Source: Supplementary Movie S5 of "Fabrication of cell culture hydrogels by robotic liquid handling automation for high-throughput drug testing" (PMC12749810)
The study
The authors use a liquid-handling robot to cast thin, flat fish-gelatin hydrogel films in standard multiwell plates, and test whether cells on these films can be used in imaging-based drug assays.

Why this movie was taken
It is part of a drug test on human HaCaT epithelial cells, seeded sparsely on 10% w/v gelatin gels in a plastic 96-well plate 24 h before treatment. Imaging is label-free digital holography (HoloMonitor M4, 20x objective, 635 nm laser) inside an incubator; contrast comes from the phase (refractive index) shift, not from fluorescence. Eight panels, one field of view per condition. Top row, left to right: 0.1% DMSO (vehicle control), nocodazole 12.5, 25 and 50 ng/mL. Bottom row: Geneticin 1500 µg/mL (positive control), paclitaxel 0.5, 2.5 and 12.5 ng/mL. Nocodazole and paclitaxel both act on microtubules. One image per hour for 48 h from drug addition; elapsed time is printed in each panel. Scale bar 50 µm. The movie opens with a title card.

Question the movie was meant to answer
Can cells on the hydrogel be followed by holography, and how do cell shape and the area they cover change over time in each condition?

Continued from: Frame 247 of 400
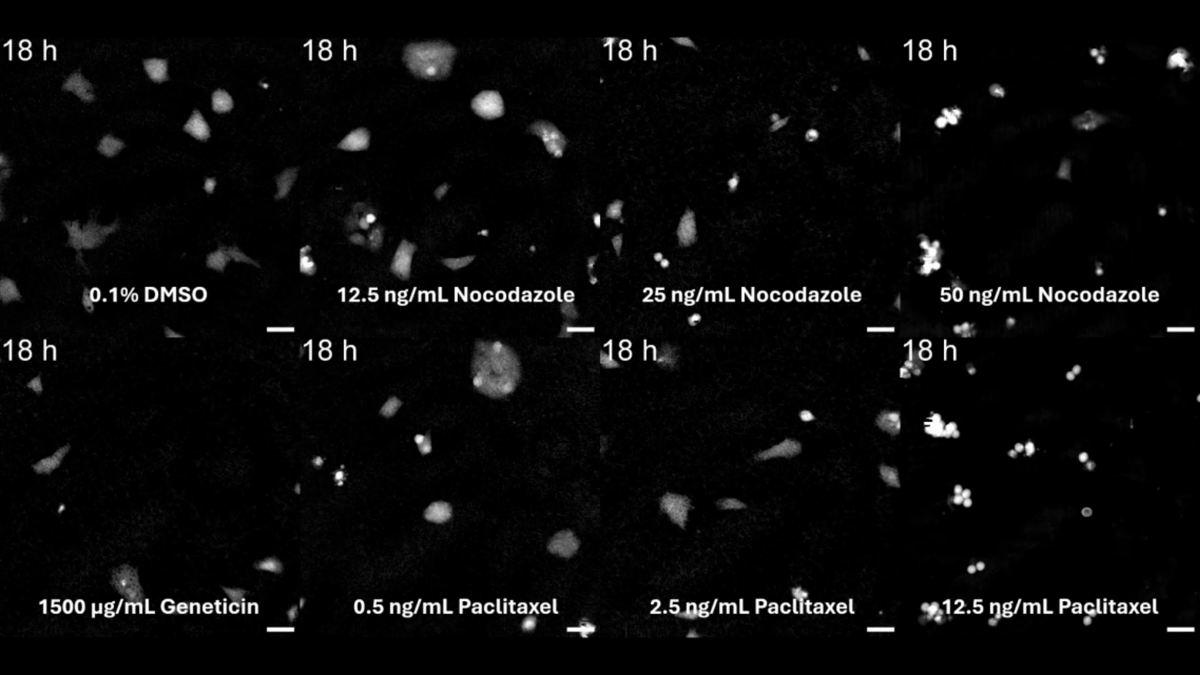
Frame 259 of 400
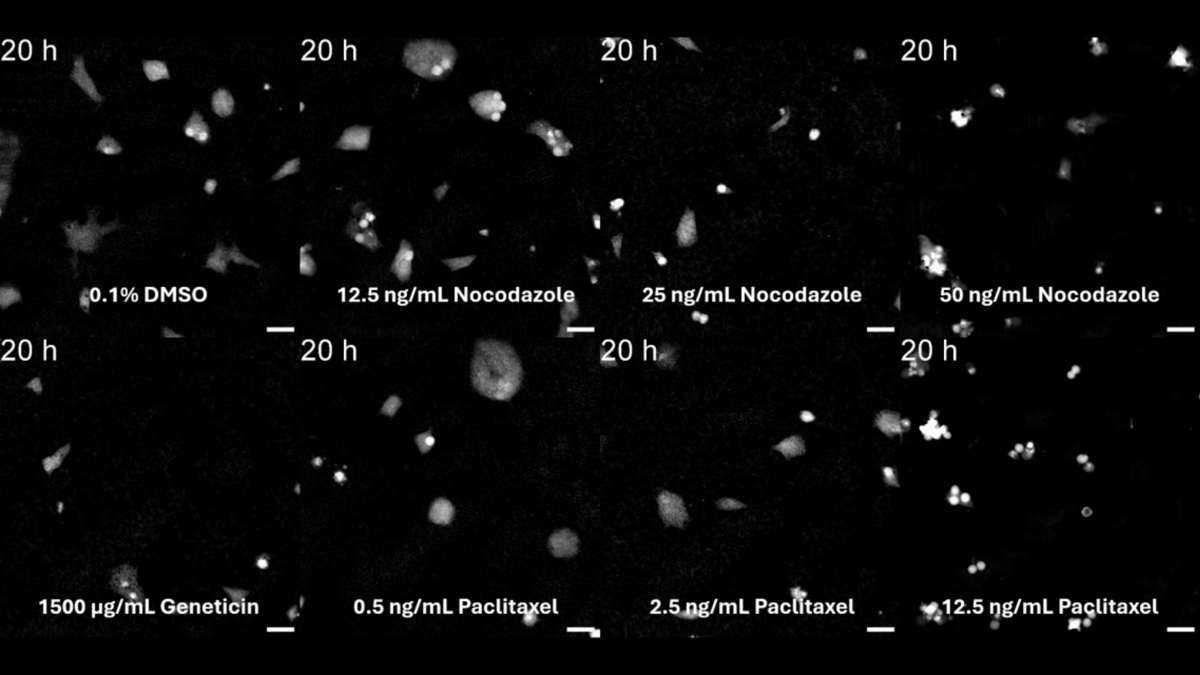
An undrugged keratinocyte patch probably passes through mitosis within this interval. One flat DMSO patch carries two thick, touching round bodies at 19 h and is a low patch with one thick margin at 20 h. Two daughters respreading beside or over a flat neighbour would explain this, although two cells contracting briefly remains possible. Paired bodies therefore occur without drug, and it is their persistence, not their shape, that could mark microtubule damage.

At 50 ng/mL nocodazole, the edge group regains a thin, tapered margin beside its thick bodies by 19 h and keeps it at 20 h, so at least one member probably rebuilt adhesions, or a flat cell was uncovered. The patch that respread by 18 h stays flat.

Other cells round up between 19 and 20 h: a tapered cell at 25 ng/mL nocodazole withdraws its tail, and a flat Geneticin cell becomes compact and thick, a first clear contraction there. The broad patch at 0.5 ng/mL paclitaxel loses its marginal round bodies and stays spread, consistent with cells rounding and rejoining the island. At 12.5 ng/mL paclitaxel, the clusters shift slightly without flattening, leaving that field least able to respread.

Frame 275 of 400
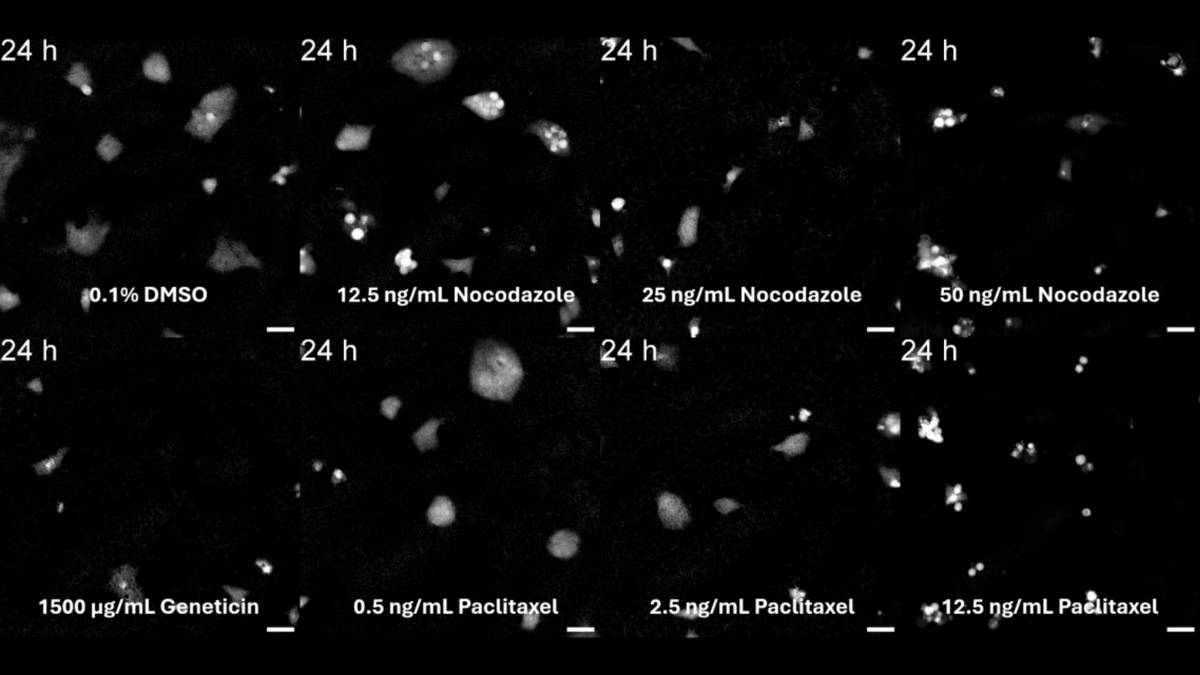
Undrugged keratinocytes are building epithelial islands. Two neighbouring DMSO patches touch by 21 h and form one continuous patch by 22 h, carrying thick round bodies of which one remains at 24 h. Cadherin adhesion with spreading would explain this, though overlap is possible and fusion need not be invoked. Controls still contract too: a tapered cell flat at 23 h is lobed at 24 h.

At 12.5 ng/mL nocodazole, an adherent patch goes from flat with one thick body at 21 h to a compact cluster of four round bodies by 23 h, and has not respread at 24 h. It had already rounded into three bodies at 4 h and recovered, so several cells rounding together, perhaps held in mitosis, is likelier than apoptotic blebbing. A compact cell at 25 ng/mL flattens by 24 h. At 50 ng/mL, the very thick corner cluster turns dim and grainy again at 24 h, as at 13 h before it recovered, so this is probably another phase-reconstruction failure, not rupture.

A cell at 0.5 ng/mL paclitaxel absorbs its thick body and stays flat, while the 12.5 ng/mL clusters remain mostly rounded. One Geneticin cell partly loosens; the rest change little.

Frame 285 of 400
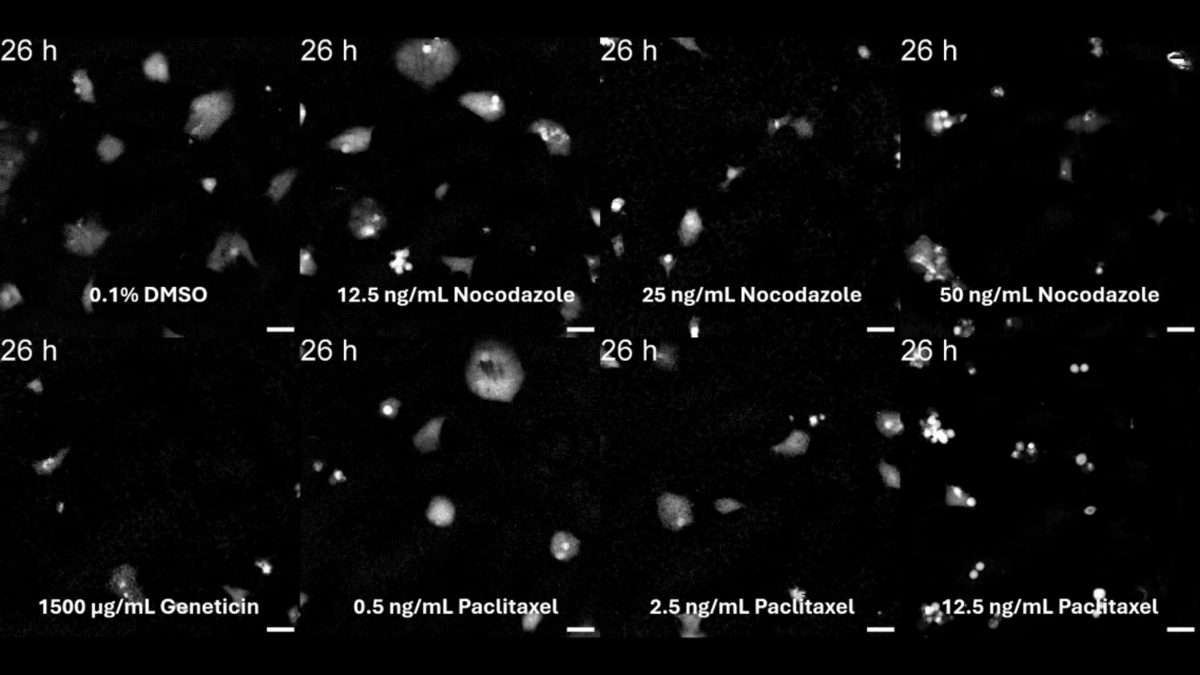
Rounded keratinocytes are diverging again, some rebuilding adhesions while others stay as clusters of round bodies. The DMSO controls set the pace of recovery: the patch formed by two joined cells withdraws to a thin arc with round bodies at 25 h and re-expands by 26 h, while the tapered cell that was lobed at 24 h is flat by 25 h.

At 12.5 ng/mL nocodazole, a cluster of round bodies loosens, then forms a low, patchy disc by 26 h. Respreading is likely, though swelling of a dying cell could look similar. Its compact neighbour stays thick and appears as five or more bodies at 25–26 h, so prolonged rounding, blebbing and death all remain open.

At 12.5 ng/mL paclitaxel, one cluster partly flattens beside thick bodies, so adhesion is not wholly lost there, while another loosens into many distinct spheres. Most are about 15 µm wide, so they are probably whole rounded cells rather than apoptotic fragments.

The broad patch at 0.5 ng/mL paclitaxel keeps its outline but develops a low-phase centre, perhaps a gap between cells, local thinning or vacuoles. Geneticin cells barely change.

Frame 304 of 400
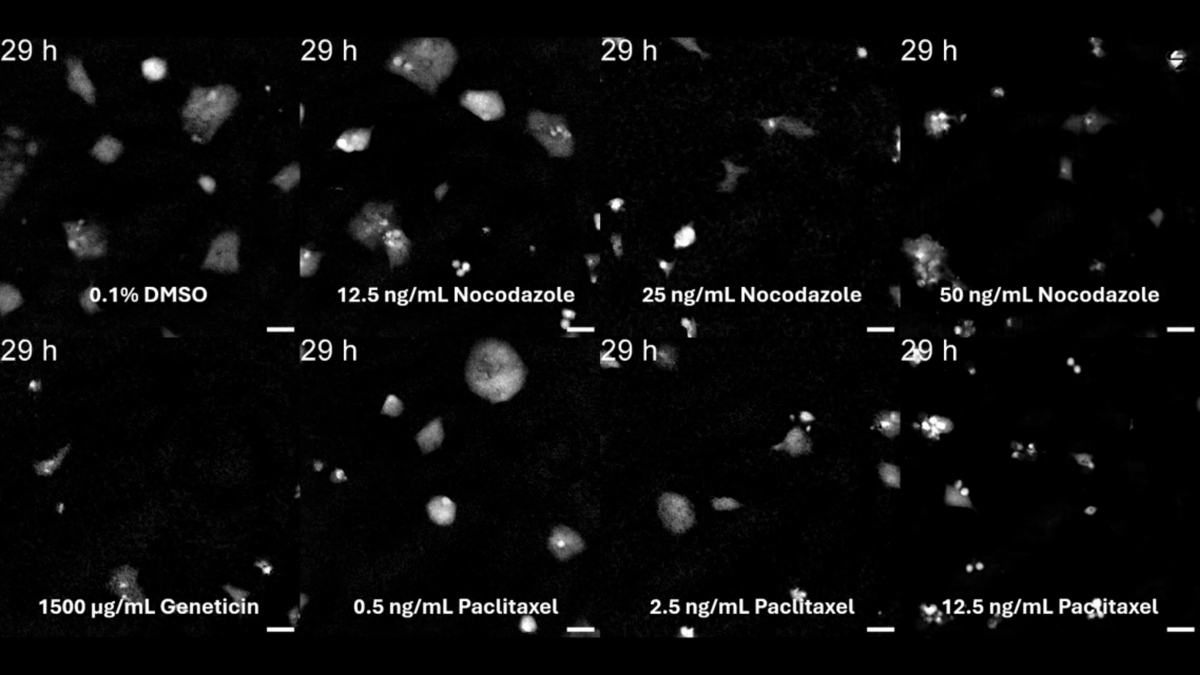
Contraction and respreading continue within hours, even in cells that looked committed to rounding. At 12.5 ng/mL nocodazole, the compact cluster flattens by 28 h and extends a tapered sheet by 29 h, after about six rounded hours; contraction or delayed mitotic exit would fit, whereas death would not. Its patchy neighbour broadens until the two appear to touch, favouring respreading over swelling. Nearby, a flat cell with concave edges collapses by 27 h, keeps a thin tail at 28 h, then becomes three round bodies.

At 0.5 ng/mL paclitaxel, a patch becomes three round bodies at 27 h and flattens over the next two hours. The broad patch's low-phase centre largely fills in, so it was reversible thinning, vacuolation or a closing gap. One DMSO arc becomes a continuous sheet by 28 h.

Most 12.5 ng/mL paclitaxel clusters stay thick, but the many-sphered one draws together and gains a smooth, lower patch on one side, suggesting that part of it respreads. In Geneticin, a triangular cell that had held its shape since 0 h shrinks to a small, thick body between 26 and 27 h and stays so, a second lasting collapse consistent with slow protein loss; the others hardly change.

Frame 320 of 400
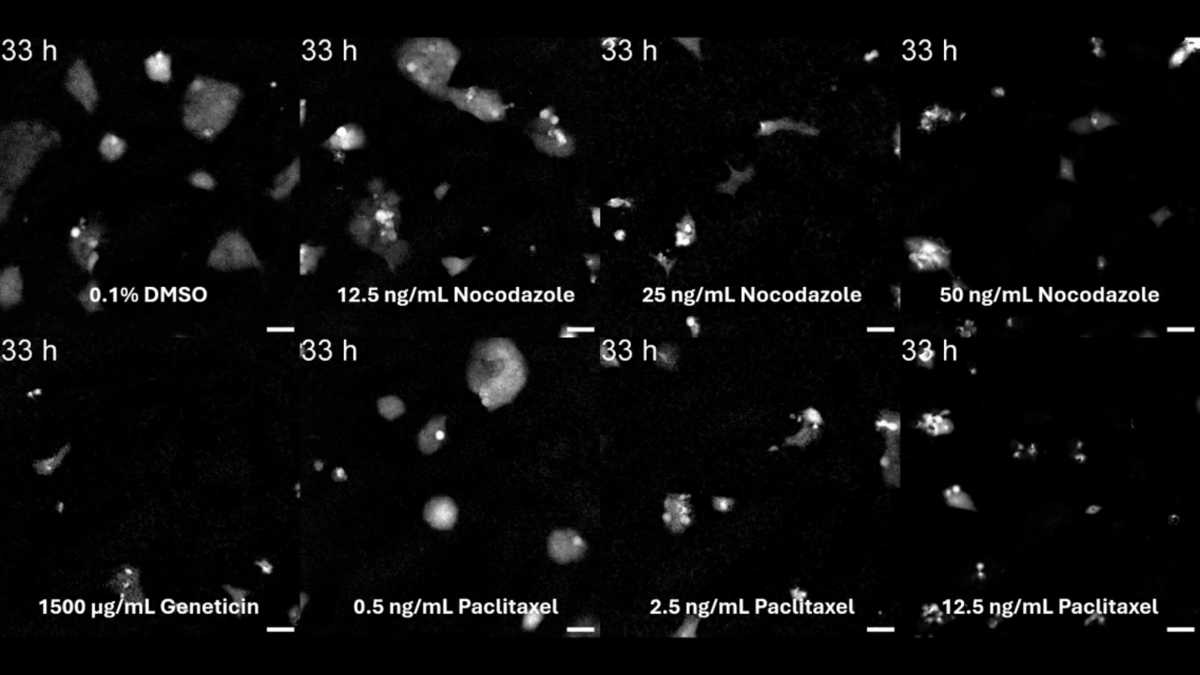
Rounding still does not commit a keratinocyte to death at the lower doses. At 12.5 ng/mL nocodazole, the three round bodies left by the collapsed cell grow a thin margin from 31 h and form one triangular patch by 33 h. Rebuilt adhesions are clear; whether the cells had divided first is not, because the bodies were never seen to separate. A broad patch and its neighbour also touch by 33 h, perhaps starting a cadherin contact. DMSO cells recover too: a patchy island at the field edge becomes a broad sheet, so graininess alone is weak evidence of damage.

At 2.5 ng/mL paclitaxel, a flat oval patch bulges at 31 h and is many-lobed by 32 h, while a small neighbour rounds; several cells rounding together or blebbing could explain this. At 12.5 ng/mL, a long-rounded pair shifts to the field edge at 31 h and is gone by 32 h, so it had detached, and a tapered cell breaks into thick lobes, yet another becomes smoother.

At 50 ng/mL nocodazole, the edge group retracts and a thick cluster shrinks, then turns grainy by 33 h, which may mark loss of its dense contents. The collapsed Geneticin cell becomes two small bodies; the others barely change.

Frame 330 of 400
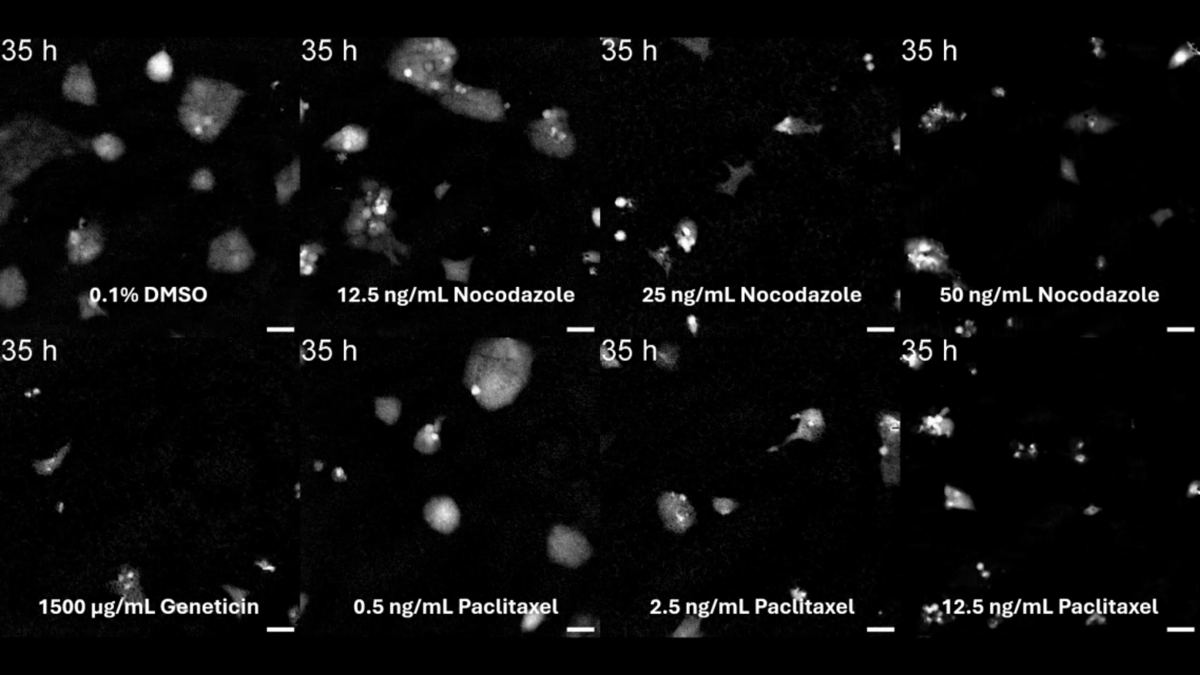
Keratinocytes at the low and middle doses are mostly absorbing their round bodies back into adherent patches. At 2.5 ng/mL paclitaxel, the many-lobed patch smooths into an oval by 35 h. It is roughly 70 µm long, large enough for several cells, so rounding of individual cells, with or without division, and reversible blebbing both fit; hourly images cannot choose. Another cell keeps a long, thin tail, probably a retraction fibre or trailing process. At 12.5 ng/mL nocodazole, the recovered triangular patch gains a four-cornered, spread outline, and the two touching patches stay joined, supporting a stable contact.

At 0.5 ng/mL paclitaxel, the broad patch's low-phase centre fills and faint dark lines cross it, probably boundaries between several cells.

In DMSO, one triangular patch rounds its outline, briefly carries two thick bodies at its margin at 34 h, then becomes a smooth disc, a sequence that fits a division inside a small island. A large sheet extends toward a compact neighbour and reaches it by 35 h. At 25 ng/mL nocodazole, an elongated cell shortens and thickens. Most 12.5 ng/mL paclitaxel clusters stay thick, and Geneticin cells barely change.

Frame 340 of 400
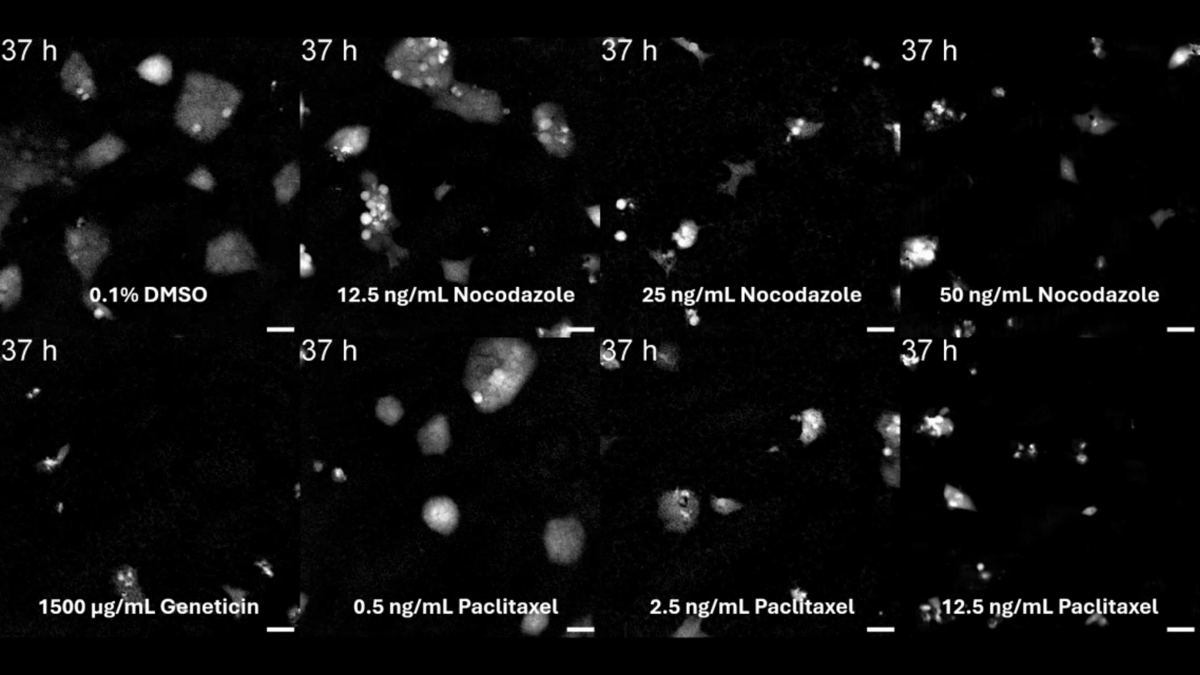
Keratinocytes are still trading adhesion for contraction cell by cell. At 0.5 ng/mL paclitaxel, a tailed patch absorbs its thick bodies by 36 h and is a smooth, flat polygon by 37 h. In the broad island, a thick region wider than one rounded cell appears near the centre by 37 h. Several cells rounding or crowding there, or a local contraction, would explain it.

At 2.5 ng/mL, the tailed cell withdraws most of its tail by 37 h and becomes compact and lobed, leaving a small remnant that favours a retraction fibre. The oval neighbour stays spread around a low-phase pocket, possibly a vacuole.

At 12.5 ng/mL nocodazole, a patchy island draws in its thin margin until it is mostly a crowd of thick round bodies, six or more, while the joined pair of patches holds and also carries several. Cells delayed in mitosis, or dying cells held on the island, would look like this. In DMSO, a compact cell meets the large sheet's extension at 36 h and elongates by 37 h as the sheet thins; a patchy island spreads.

A third Geneticin cell thickens and becomes lobed, joining the two that had collapsed earlier. Most 12.5 ng/mL paclitaxel clusters persist.

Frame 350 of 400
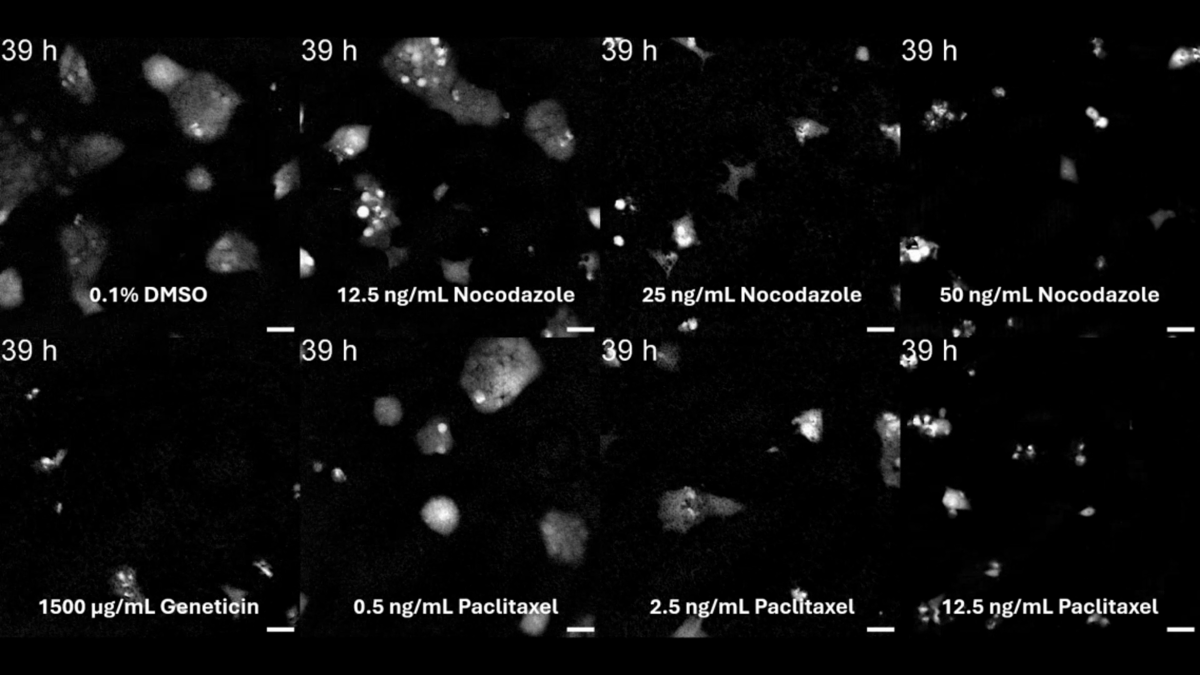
Keratinocytes that keep their adhesions are now meeting neighbours, a step toward larger epithelial islands. In DMSO, a compact patch tapers toward the large polygonal one and touches it by 39 h, while another patch's tail reaches a small neighbour at 38 h and the two look continuous an hour later. At 2.5 ng/mL paclitaxel, the oval patch and its tapered neighbour also join by 38 h and stay joined. Cadherin contacts are probable, though overlap would look similar.

At 50 ng/mL nocodazole, the patch that had rounded until 15 h and then respread gathers into two equal, thick round bodies by 38 h, still unspread at 39 h. It had grown to about 2,600 µm² with more phase signal than before. A second attempt at mitosis some 21 h after the first recovery would fit, as would contraction of two cells. A rounded group at the edge turns uneven.

At 12.5 ng/mL paclitaxel, a tapered cell rounds up. At 0.5 ng/mL, the island's central thick region fades by 39 h, leaving open whether cells divided there. The thickened Geneticin cell has not respread, keeping late toxicity plausible.

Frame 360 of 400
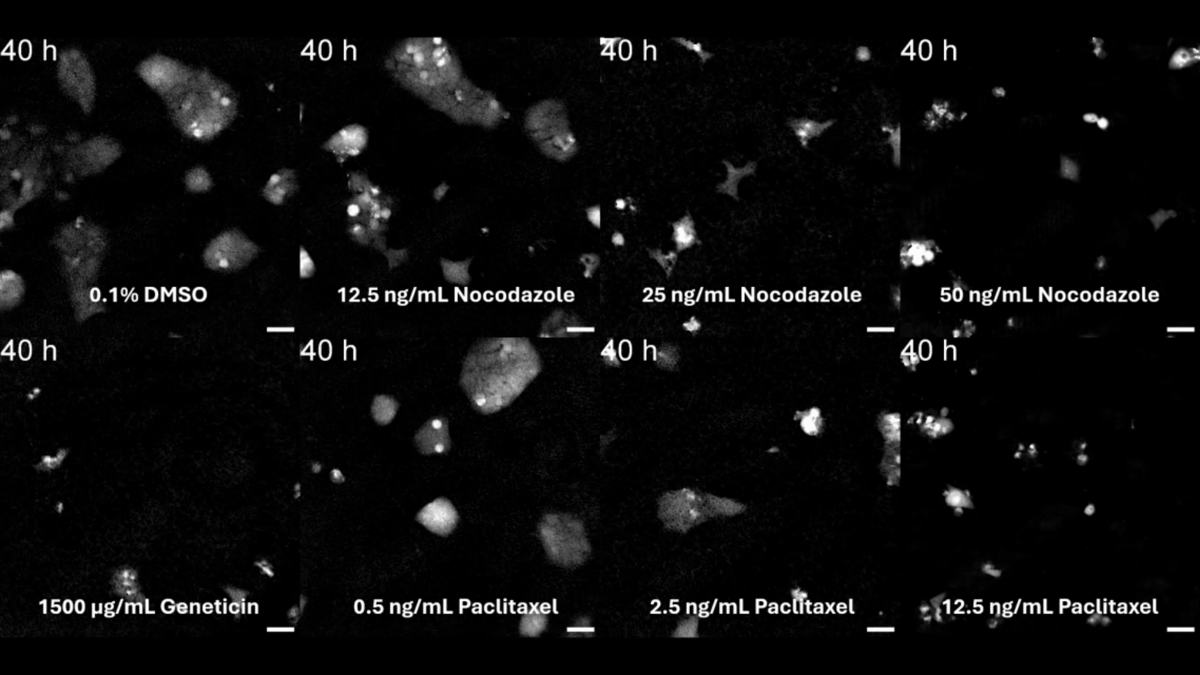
Junctions between neighbouring keratinocytes are probably being consolidated, while single cells keep contracting. In DMSO, the compact patch and its large neighbour lose the notch between them and become one smooth, tapered patch. At 2.5 ng/mL paclitaxel, the joined oval and tapered patches hold together as the low-phase pocket largely fills. Cadherin contacts pulled into line by actomyosin would explain both, though no boundary can be resolved. Joining is not universal: the large DMSO sheet thins and becomes patchy.

At 2.5 ng/mL, another cell withdraws its thin edge into a thick, lobed body. At 0.5 ng/mL, a patch shows two thick bodies, each about 15 µm wide, at opposite margins but stays flat between them. They match whole rounded cells, so mitosis or rounding of two cells within a small island is likelier than blebs of one cell. At 50 ng/mL nocodazole, the paired bodies remain unspread, leaving division unproven, and the edge group compacts. Most Geneticin cells barely change, the contracted ones showing no recovery, and most 12.5 ng/mL paclitaxel clusters persist.

